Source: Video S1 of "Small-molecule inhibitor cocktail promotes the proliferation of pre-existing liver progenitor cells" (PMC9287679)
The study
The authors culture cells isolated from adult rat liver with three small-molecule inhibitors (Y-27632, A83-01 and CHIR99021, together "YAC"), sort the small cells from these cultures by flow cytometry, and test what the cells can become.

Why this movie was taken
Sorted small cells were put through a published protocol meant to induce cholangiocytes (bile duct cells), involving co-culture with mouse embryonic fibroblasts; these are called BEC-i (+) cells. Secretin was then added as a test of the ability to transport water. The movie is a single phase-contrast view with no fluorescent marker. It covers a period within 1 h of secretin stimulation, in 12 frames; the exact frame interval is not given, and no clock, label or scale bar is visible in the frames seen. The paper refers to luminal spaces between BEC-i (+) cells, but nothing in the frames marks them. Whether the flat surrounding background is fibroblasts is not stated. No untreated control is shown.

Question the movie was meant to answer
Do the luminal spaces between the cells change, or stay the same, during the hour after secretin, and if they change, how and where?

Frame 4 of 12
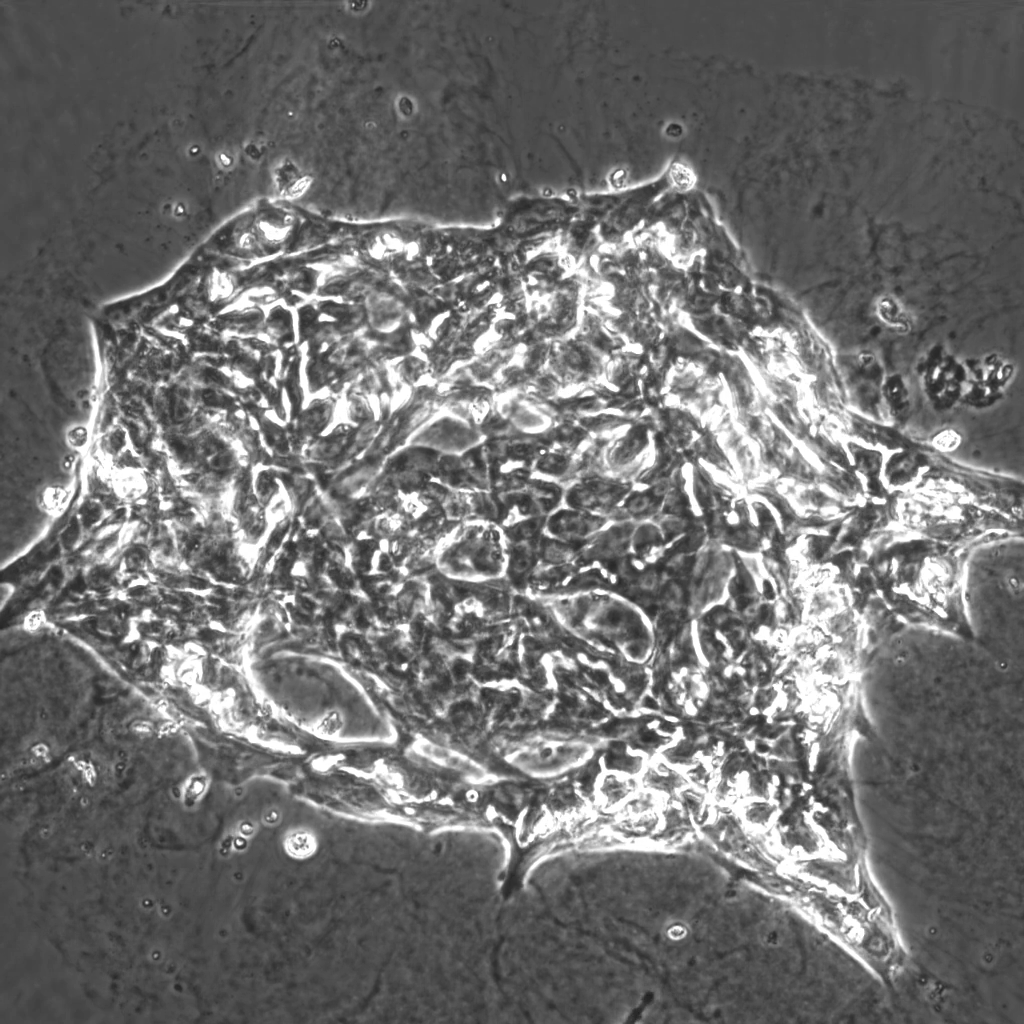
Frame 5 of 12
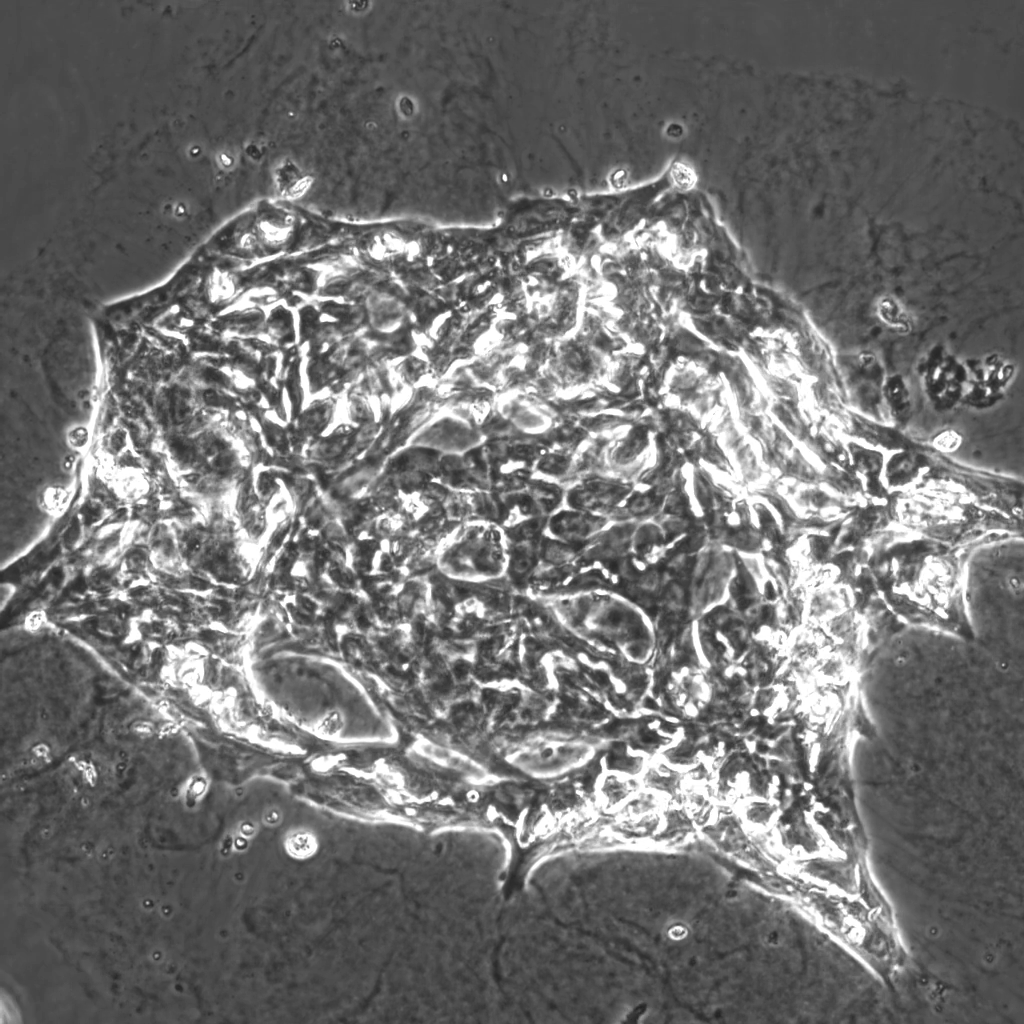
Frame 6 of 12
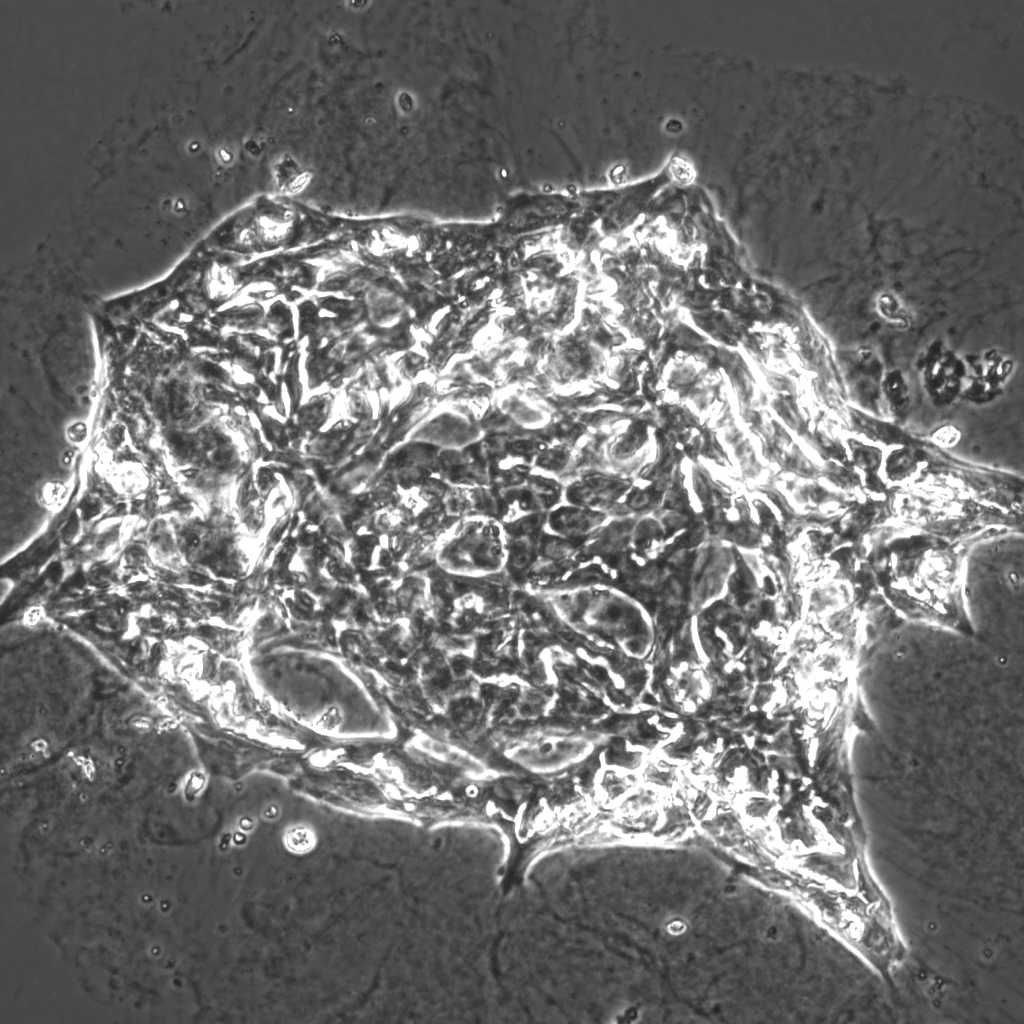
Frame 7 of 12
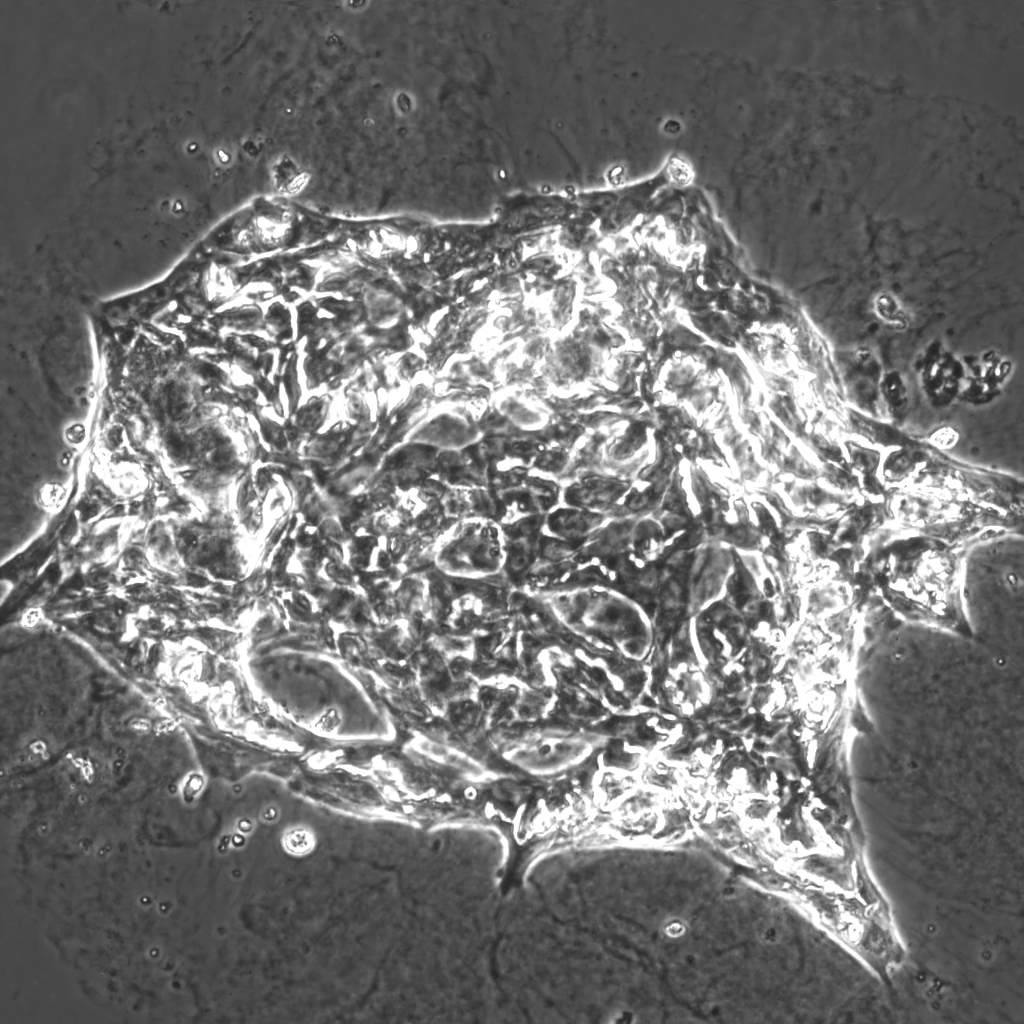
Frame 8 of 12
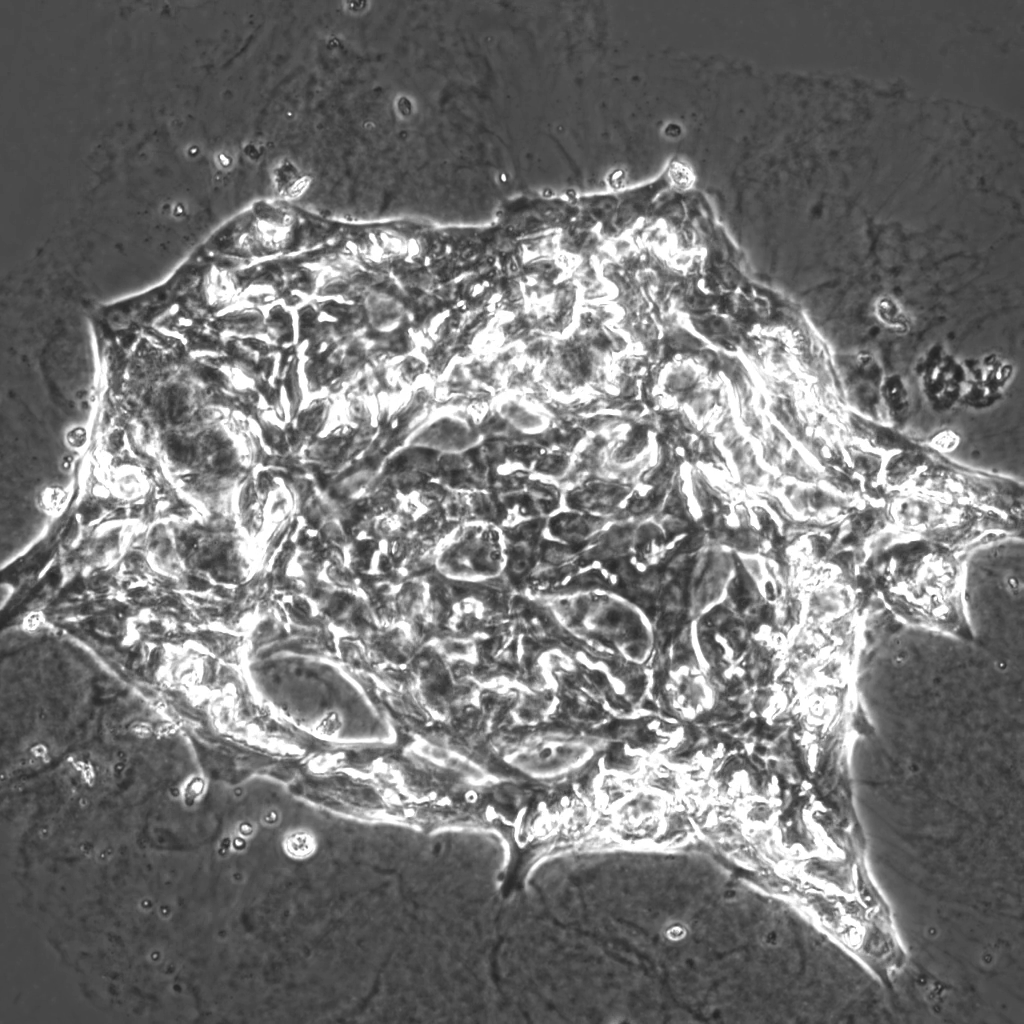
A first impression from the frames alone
Smooth grey patches with bright rims form where individual cell outlines fade. Seen: texture of separate cells is gradually replaced by soft, darker rounded patches bordered by bright bands, and the patches persist once formed. This differs from the widening of narrow clefts elsewhere. Established: transporting epithelia can lift into domes when fluid collects beneath them, and expanding lumens can take cells out of the focal plane. Inference: the patches may be domes or cyst-like lumens. Domes would imply net transport toward the substrate side, the opposite of ductal secretion into an apical lumen, so identifying them would bear directly on the direction of water transport.

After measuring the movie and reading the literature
One colony area spreads and blurs after secretin
In one colony of bile-duct-like rat liver cells, one patch on the left widened and lost fine detail steadily after secretin, which could be a fluid pocket inflating, but one flat view without an untreated control cannot show that there is fluid or on which side of the cells it lies.

What cannot be decided comes first. Whether the patches hold fluid, on which side of the cells, and whether secretin causes them needs a z-stack, a lumen marker and a vehicle control. The movie and paper offer none.

What is seen is narrower than the first reading. Both named left patches lose about a fifth to a third of their fine texture, steadily, while the background, the central plate and the top-left cells do not. The change is under way by frame 2. The patches do not darken; their rims brighten. Blurred cell-like shapes remain inside.

Widening is clear in only one of the two. In the upper patch the short axis grows from 40 to 67 pixels, rising at every frame, and the median radius of its two parts rises. Its long axis does not grow by tracking. The lower patch barely widens. Two small patches at the upper right also enlarge.

Smoothing is not a reliable sign of spreading. Of 23 smoothing regions in the colony, 8 show clear local spreading, and the overall correlation is weak. Spreading accounts for about a third of the texture loss in the upper patch and half in the lower, by warping frame 1. The rest could be loss of focus, as expected if cells lift, but equally if cells change shape.

None of seven measurable pre-existing openings or pale spaces clearly widens; one shrinks out of measurement and one is unstable, and brightening rims bias the measurement against widening. The contrast with the upper patch is therefore suggestive, in one colony.

An expanding fluid space, probably an apical lumen seen face on, is the best reading of the upper patch at about 0.65 for both kinds together. Domes are not excluded but have no evidence of their own; the preference for an apical lumen rests on known secretin physiology and on staining of other fields. Cell rearrangement or a response to the washes and HBSS is a live rival at about 0.3. Focus drift is unlikely.

The source paper says luminal space enlarges under secretin and prints this field at 0 and 60 minutes, where the patches are visible but unmarked. It does not measure them or discuss which way the water moves. Controlled secretin swelling of cholangiocyte organoids is already in print. What is left is an uneven local pattern in one colony, of low interest until controlled.

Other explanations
1) Sub-epithelial dome, fluid toward the substrate. For: rounded, texture fades; swelling of domes under Y-27632 is cited in PMC10690596, and YAC is in the induction medium. Against: no measurement gives the side; secretin is expected to drive apical secretion. 0.20.
2) Cell rearrangement, flattening or pulling by neighbouring bands, or cell shape change after three PBS washes and transfer to HBSS, with no cavity. For: no vehicle control; 15 of 23 smoothing regions show no clear spreading; patch B hardly widens; long axis of A does not grow by tracking. Against: rims of A part steadily while the central plate does not spread (80.0 to 80.2 px). 0.30.
3) Global focus drift, exposure or splicing. Against: background texture and grey constant while x-y jumps occur. 0.03. Saturated pixels rise from 3.8 to 8.2 percent, so rim positions are partly threshold dependent.
Remaining 0.02: other.

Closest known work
Nearest: PMC7900156 (opened): human cholangiocyte organoids enlarge 1.74- to 2.21-fold in diameter within 120 min of secretin, compared with unstimulated controls and reduced by somatostatin. Same: secretin, inflation in an hour or two. Different: free 3D organoids, human, controlled. Source PMC9287679 (opened): same event stated as luminal enlargement. PMC9171199 (opened): gallbladder organoids grow about 10 percent in 1 h of forskolin. PMC10690596 (opened): domes by apicobasal fluid flow, not liver, no secretin. PMC10475568, PMC6056467, PMC12819578, PMC8185093 (opened by keyword): returned passages show no secretin-driven patches or domes. Nishikawa 2013 and Katsuda 2017 not read. Left as new: only the uneven, local pattern in one attached colony, without a mechanism.

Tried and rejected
Global defocus, exposure and drift. Absolute darkening: not found. Smoothing as a general sign of spreading: failed, 8 of 23 regions. Blur alone: 1 to 1.6 px of blur reproduces the texture values, so blur is sufficient but not proven. Stretch alone: not sufficient. Openings: median radius change of large hole 33 to 35.5, ring 13 to 12, pale3 19.5 to 20.5, wedge 7 to 7.5, low space 11 to 9, tear-shaped space 12 in frame 1 then 19 to 16.5 (unstable), oval 17 to 0 (lost as bright bands cross it); an eighth could not be measured (0 throughout). Brightening rims bias radii downward, so small widening in these could be missed. Flow near saturated bands is unreliable.

